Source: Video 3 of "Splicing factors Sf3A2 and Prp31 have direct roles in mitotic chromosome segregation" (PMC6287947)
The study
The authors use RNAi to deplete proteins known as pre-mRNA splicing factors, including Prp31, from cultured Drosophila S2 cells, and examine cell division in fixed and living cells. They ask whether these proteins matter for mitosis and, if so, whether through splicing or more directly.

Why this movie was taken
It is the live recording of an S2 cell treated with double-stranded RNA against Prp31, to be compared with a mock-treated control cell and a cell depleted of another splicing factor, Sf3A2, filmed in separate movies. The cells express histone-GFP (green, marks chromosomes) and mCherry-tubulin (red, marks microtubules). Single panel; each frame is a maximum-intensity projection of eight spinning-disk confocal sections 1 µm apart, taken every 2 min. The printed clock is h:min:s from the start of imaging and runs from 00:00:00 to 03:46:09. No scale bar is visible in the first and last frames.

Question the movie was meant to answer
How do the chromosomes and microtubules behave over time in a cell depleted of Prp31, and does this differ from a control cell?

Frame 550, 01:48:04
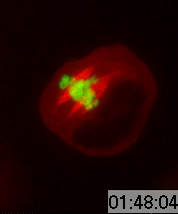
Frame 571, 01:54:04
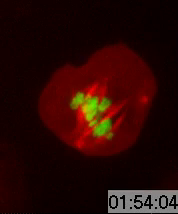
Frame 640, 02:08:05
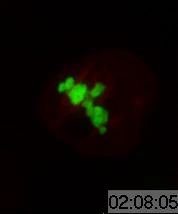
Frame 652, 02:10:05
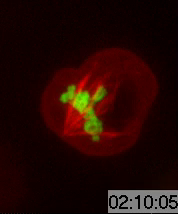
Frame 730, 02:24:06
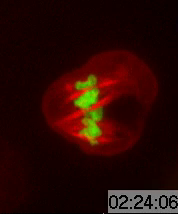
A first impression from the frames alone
Compartments and spindle repeatedly exchange places within minutes, as if the cell contents tumble. Seen: the tubulin-excluding region is on one side at 1:48, absent at 1:54, beside one pole at 2:08, opposite at 2:10 and 2:22, near the other cortex at 2:32, on another side of the chromosomes at 2:34, and on the opposite side again by 2:36. Chromosomes and centrosomes shift with these exchanges and enter or leave view. From imaging logic: in a maximum projection a region looks dark only if every imaged section is dark there, so the large compartment probably spans most of the imaged depth. The outline does not obviously shrink when it vanishes at 1:54, which fits moving or rolling out of depth better than discharge. Inference: repeated cortical contraction or cytoplasmic rolling could be a main driver of alignment loss, separate from kinetochore or pole defects.

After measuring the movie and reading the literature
Contents of one arrested cell begin shifting
In the one filmed fly cell stuck in mitosis after loss of Prp31, a large tubulin-free region that had kept its place for at least 42 minutes began changing place every few minutes while the chromosomes moved mostly as a group, and for the first half hour the cell outline stayed as steady as before; what drives this is unknown.

What could not be tested comes first. There is one Prp31-depleted S2 movie, without depth information and without actin, myosin or membrane markers. Neither cause nor specificity can be settled.

A dividing cell normally holds its spindle steady through astral microtubules and a stiff round cortex (established). In this cell a large tubulin-free region kept its place from 1:10 to 1:52: consecutive overlap was at least 0.66 in 22 of 22 steps. Changes build from about 1:46; at 1:54 overlap is 0.06, and it is below 0.3 in 23 of 28 steps to 2:48. Part of this low overlap comes from smaller, multiple dark regions. Chromosome steps beyond the earlier maximum of 8.2 px occur in 0 of 22 steps before and 14 of 28 after. The first reader's exchange is therefore real.

The outline hardly takes part at first: overlap 0.97 across the largest exchange and a median of 0.951 up to 2:24, against 0.958 before. After 2:26 it becomes less steady. Whole-cell rolling is unlikely at onset.

Whether the contents tumble as one body is not supported. Chromosomes fit a rigid move in 22 of 28 steps, but that move does not predict the dark region, and candidate poles follow the chromosome direction in only 3 of 9 steps and oppose it in 4. Turning out of plane remains untestable. Exchange with unimaged depth is my preferred reading; filling and emptying in place is not excluded.

The claim that tumbling mainly drives alignment loss is not supported either. Chromosomes were poorly ordered before. Their projected row began lengthening before 1:54, lengthened further to 2:28 with a dip at 2:16, and split into three only by 2:44. Some of this may be tilt. Contractility is plausible from indentations and late blebs, but its correlation with chromosome movement disappears after detrending, and Video 2 shows outline change with small chromosome steps.

None of three other S2 movies repeats it, but Videos 1 and 2 lack a comparable compartment. In Video 9 chromosomes wander individually (rigid fit 0.65). A dying or light-damaged cell remains a serious upstream possibility.

The paper reports oscillating, dispersing chromosomes and shows this cell in Figure 2 without comment on the compartments. Nearest is BAG3 depletion in HeLa, where cortical blebbing accompanies spindle displacement, rotation and poor congression. What is left as new is a description of one cell. More Prp31-depleted cells imaged through full depth, with and without Rok inhibition, would decide.

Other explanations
1) Whole-cell rolling, about 10%. For: chromosomes and dark region move in and out of view. Against: non-round outline and its upper-left notch stay put across the largest exchange. Out-of-plane turning of the contents alone is untestable.
2) Compartments filling and emptying in place, about 15%. For: several dark regions come and go; area fell 7% at 1:46-1:54 and drifted down again by 2:28. Against: area recovered at 1:56, and chromosomes shifted 21 px at the same step.
3) Refocusing or z drift, about 5%. For: more chromosome signal enters view around 1:54. Against: outline and faint neighbours do not change; movement goes on for an hour in varying directions.
4) Spindle or kinetochore forces moving chromosomes, with cytoplasm passive: about 25% as driver. For: poles often do not follow the chromosomes; the paper finds Ndc80 defects. Against: chromosomes mostly move together, whereas in Video 9 (1 cell) they wander individually. The comparison is imperfect, because the Video 3 chromosomes are already clumped.
5) Dying or photodamaged cell as upstream cause, about 45%, compatible with the above. For: onset nearly 2 h into imaging, multilobed blebbing and smaller projected area late. Against: spindle and condensed chromosomes last to 3:46; Video 2 (1 cell) was filmed about 4 h without it.
Percentages for 4 and 5 concern cause and overlap with the others.

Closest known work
PMC4619738 (opened), nearest: HeLa cells depleted of BAG3 show abnormal cortical blebbing associated with spindle displacement, large xy movements and z rotations (about 53% of cells), and delayed congression. Same: unstable spindle/chromosome position with cortical blebbing in delayed mitosis. Different: human cells, other protein, actin imaged, no tubulin-excluding compartments. Left as new: only the description of large tubulin-free regions changing place inside an initially steady outline, in 1 cell.
PMC6287947 (source, opened): chromosome oscillation and dispersal; not compartment exchange.
PMC6003134 (opened): normal S2 mitosis ultrastructure; passages returned describe ER stacks and vesicles, not large mobile compartments.
PMC3080273 (opened): no match to my terms.
PMC10866705 (abstract only): actomyosin flow reorganises ascidian oocyte cytoplasm.
PMC3763371 (abstract only): Ect2/RhoA stiff metaphase cortex.

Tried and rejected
Global dark-fraction score in Videos 1, 2, 9: high where no compartment was visible, so discarded; contrast sheets used instead, which are not a measurement. First outline threshold cut into dark areas; replaced. Automatic pole detection often picked fibre ends; 9 steps paired by eye, only 3 agree with the chromosomes, so 'spindle carried as a unit' was dropped. Shared in-plane transform for chromosomes and dark region: failed. Outline-chromosome link: lost after detrending. 17% red rise at 1:54: no longer used as strong support. Steady outline: claim limited to 1:54-2:24. Not run, no calls left: dark-region overlap in Video 9, alignment relative to spindle axis, embryo movies.

